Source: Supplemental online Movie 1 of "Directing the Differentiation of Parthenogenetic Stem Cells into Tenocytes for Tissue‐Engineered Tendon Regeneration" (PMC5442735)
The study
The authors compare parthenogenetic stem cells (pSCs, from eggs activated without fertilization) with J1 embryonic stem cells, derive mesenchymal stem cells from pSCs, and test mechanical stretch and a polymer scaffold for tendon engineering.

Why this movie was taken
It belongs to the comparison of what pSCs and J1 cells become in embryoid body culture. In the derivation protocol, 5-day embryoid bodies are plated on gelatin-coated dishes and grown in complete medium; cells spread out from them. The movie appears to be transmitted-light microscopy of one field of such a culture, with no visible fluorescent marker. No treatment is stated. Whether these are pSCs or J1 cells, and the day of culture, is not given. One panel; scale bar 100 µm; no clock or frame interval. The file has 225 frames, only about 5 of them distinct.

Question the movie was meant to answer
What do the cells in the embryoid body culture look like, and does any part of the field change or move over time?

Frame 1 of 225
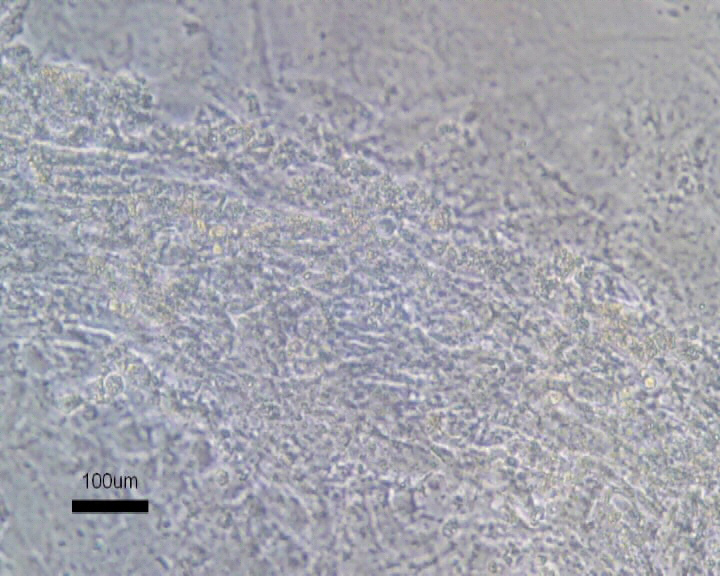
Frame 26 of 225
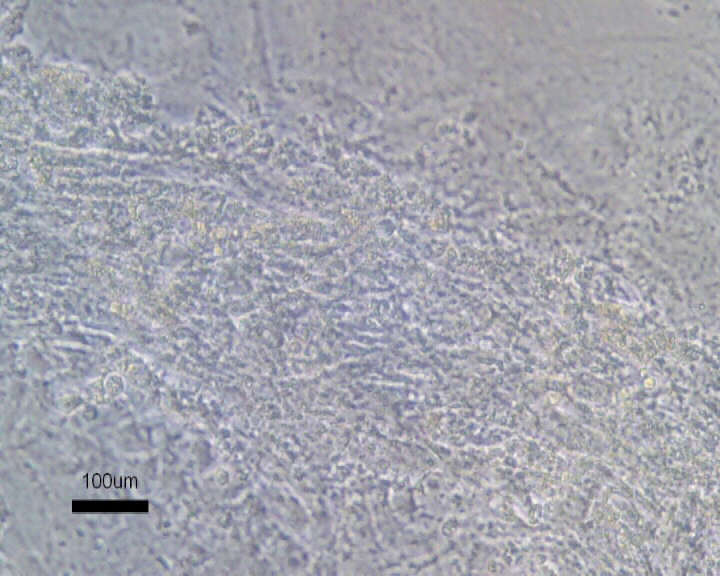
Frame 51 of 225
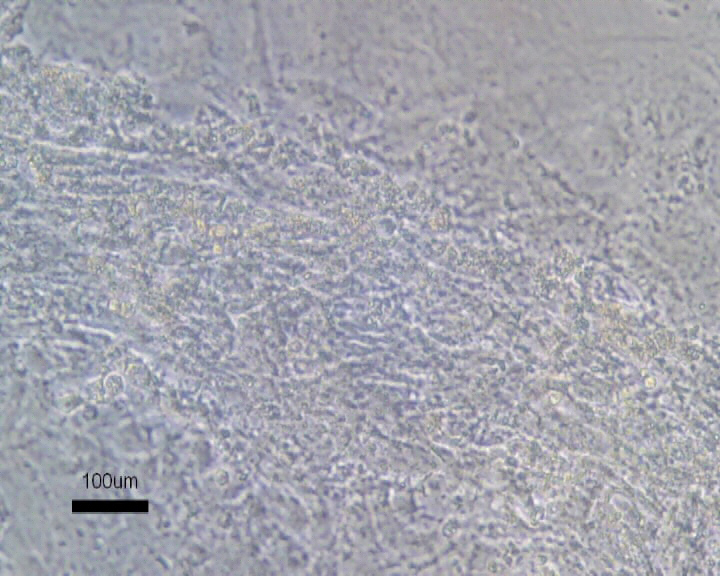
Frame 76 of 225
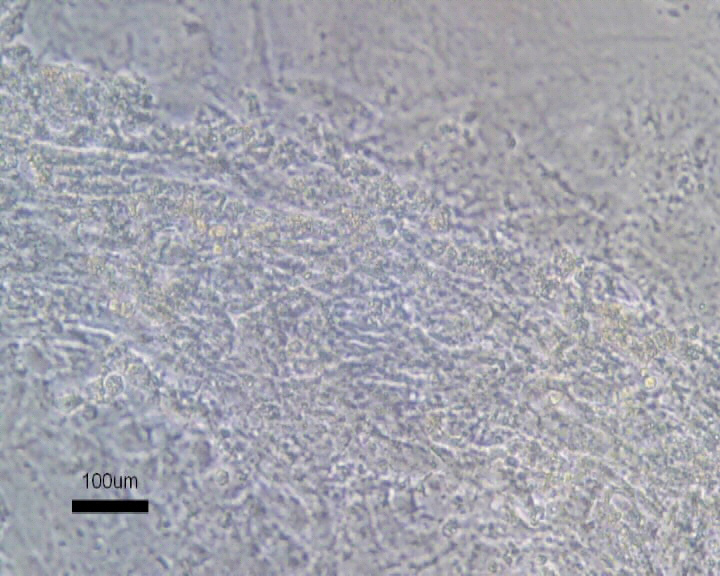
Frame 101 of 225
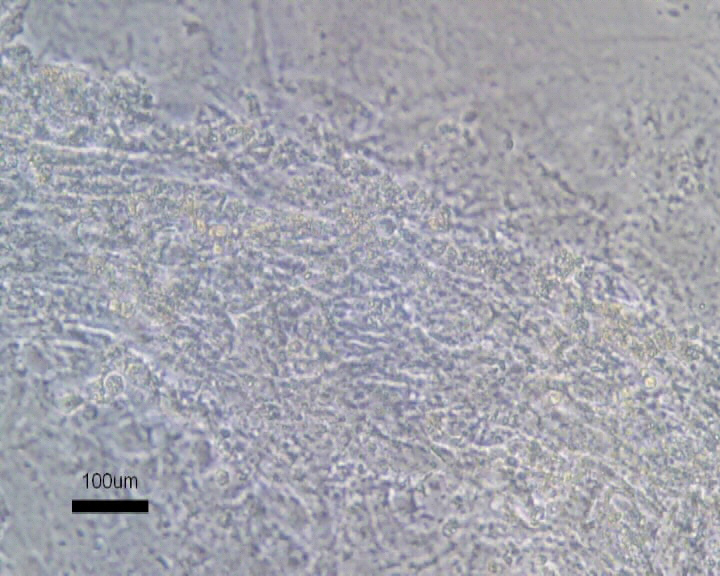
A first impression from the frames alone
Connected outgrowth tissue contracts from two sides and recoils to its starting shape. The frames show tissue from opposite limbs moving inward by up to about 3.5 µm at frame 26, with about 4% local area loss at the meeting point. By frame 51 the tissue has gone back along the same paths to within a few tenths of a micrometre. Convergence with still flanks excludes stage drift, and the full return excludes migration or lasting compaction. Cardiomyocytes are known to appear and beat in mouse embryoid bodies, so they are the likeliest source, but smooth or skeletal muscle would look the same. The background mentions no contraction. One event does not show rhythm.

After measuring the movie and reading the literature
Beating heart-muscle patch, already reported by the authors
In one of five still images a patch of tissue grown from mouse stem cells is squeezed together by up to about 3.7 µm, and in the other four it is at rest, which fits the beating heart muscle the authors say this movie shows.

What is untested comes first. This field has no cardiac stain, calcium signal, myosin block or clock, and the paper has no second movie. Which muscle contracts, and whether it beats in rhythm, cannot be settled from these pixels. What can be settled is that tissue contracted, and that the authors already said so.

The file holds five real images, each shown for 25 frames and then replayed; frame 126 is an exact copy of frame 1. Contraction is seen in one image of five, in one field. The repeat later in the file is a loop.

That one contraction is firm. From frame 1 to frame 26, 232 of 588 overlapping patches move more than 1 µm; in the three other resting images none moves even 0.6 µm. All 72 right-limb patches move left; on the left limb, 30 of 30 move down and 26 of 30 right. Peak displacement is 3.7 µm, or 3.6 if the pixels are not square. The strongest squeeze, about 4% of local area, lies near the branched border, against 0.1% or so in resting images. Frames 51, 76 and 101 match frame 1 to about half a micrometre, focus is steady, and an imposed shift was recovered.

Some measurements trim the first reader's wording. There is no single meeting point: weaker squeezes lie along the right limb. Flanks average 0.2 µm or less per axis but peak at 0.47 µm. A drift of 0.1-0.2 µm builds up. Return 'along the same paths' was never recorded.

What contracts? The Results cite Movie 1 for 'beating cardiomyocytes'. Figure S10c is, by eye, a still of this field, and its legend says parthenogenetic outgrowth resembling beating cardiomyocytes. Against a firm cardiac label, skeletal-muscle genes myf5 and myod1 also rise in these cultures (Figure S7), and the staining shown is myogenin and alpha-actin. Cardiac identity is therefore a likely inference. The parthenogenetic origin rests on the legend; two pictures labelled parthenogenetic in Figure 1A look the same as two labelled J1 in Figure S12, so such labels deserve care.

Nearest known work: beating colonies from mouse parthenogenetic cells (PMC4482509) and force-producing muscle from them (PMC5557729). Motion analysis of beating embryoid bodies exists too (PMC8633008). Only the displacement numbers of one image are left as new. The finding is real, reasonably interpreted and already reported.

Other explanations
1. Skeletal or smooth muscle contraction, about 0.09. For: myf5 and myod1 rise (Fig. S7), myogenin and alpha-actin staining (Fig. S8), muscle in teratomas (Fig. S11). Against: the authors report beating cardiomyocytes, and these are the usual spontaneous beaters in such cultures (established knowledge). Pixels cannot separate them.

2. Stage drift, under 0.01. Against: the limbs move in opposed directions while bare regions average 0.1 µm or less. A drift of 0.1-0.2 µm is real but too small.

3. Focus or medium disturbance, about 0.02. Against: sharpness varies by about 1% and median correlation is 0.95. A brief local push on the tissue cannot be excluded from one image.

4. Slow migration or lasting compaction, about 0.02. Against: frames 51, 76 and 101 match frame 1. Caveat: intervals are unknown.

5. Frame assembly. Looping is real and makes rhythm in the file an artefact, but repeating images does not create the deformation. The true order of the five images cannot be verified.

Items 1 to 4 share the probability left after cardiomyocyte 0.84; the remainder is unassigned.

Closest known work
Nearest: PMC5442735 (source, opened): same movie, same claim. Left as new: only the displacement and strain numbers for one image.
PMC4482509 (passages opened): mouse parthenogenetic cells give beating colonies at day 10 of hanging-drop then adherent culture. Same cell kind and outcome; differs in genetic selection and no motion map.
PMC5557729 (passages opened): mouse pSC cardiac bodies and engineered muscle contract spontaneously, force measured. Differs in purified cardiomyocytes.
PMC4284990 (passages opened): parthenogenetic ES cells in a near-identical EB outgrowth protocol; spindle and brick-shaped cells described, no beating in the passages returned.
PMC5075200 (passages opened): parthenogenetic ES cells to fibroblasts; cites earlier pSC cardiomyocyte work, no beating of its own in those passages.
PMC7045450 (passages opened): PSC cardiomyocytes with IGF-II; no beating passage returned.
PMC8633008 (passages opened): image analysis of beating mouse embryoid bodies; arsenic study, ES cells.
PMC3984432 (passages opened): image-correlation motion fields in single beating human iPS cardiomyocytes; same class of method.

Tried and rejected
Drift, focus change and persistent compaction: tested, rejected. Second beat at frame 151: rejected, pixel-identical loop. Single meeting point: not upheld. 'Same paths': not testable. Non-square pixels: tested, changes the peak by 3%. Numerical registration of Fig. S10c to the movie: not possible, figure files are not in the sandbox, so the match is by eye. Two scripts failed on settings and were fixed.

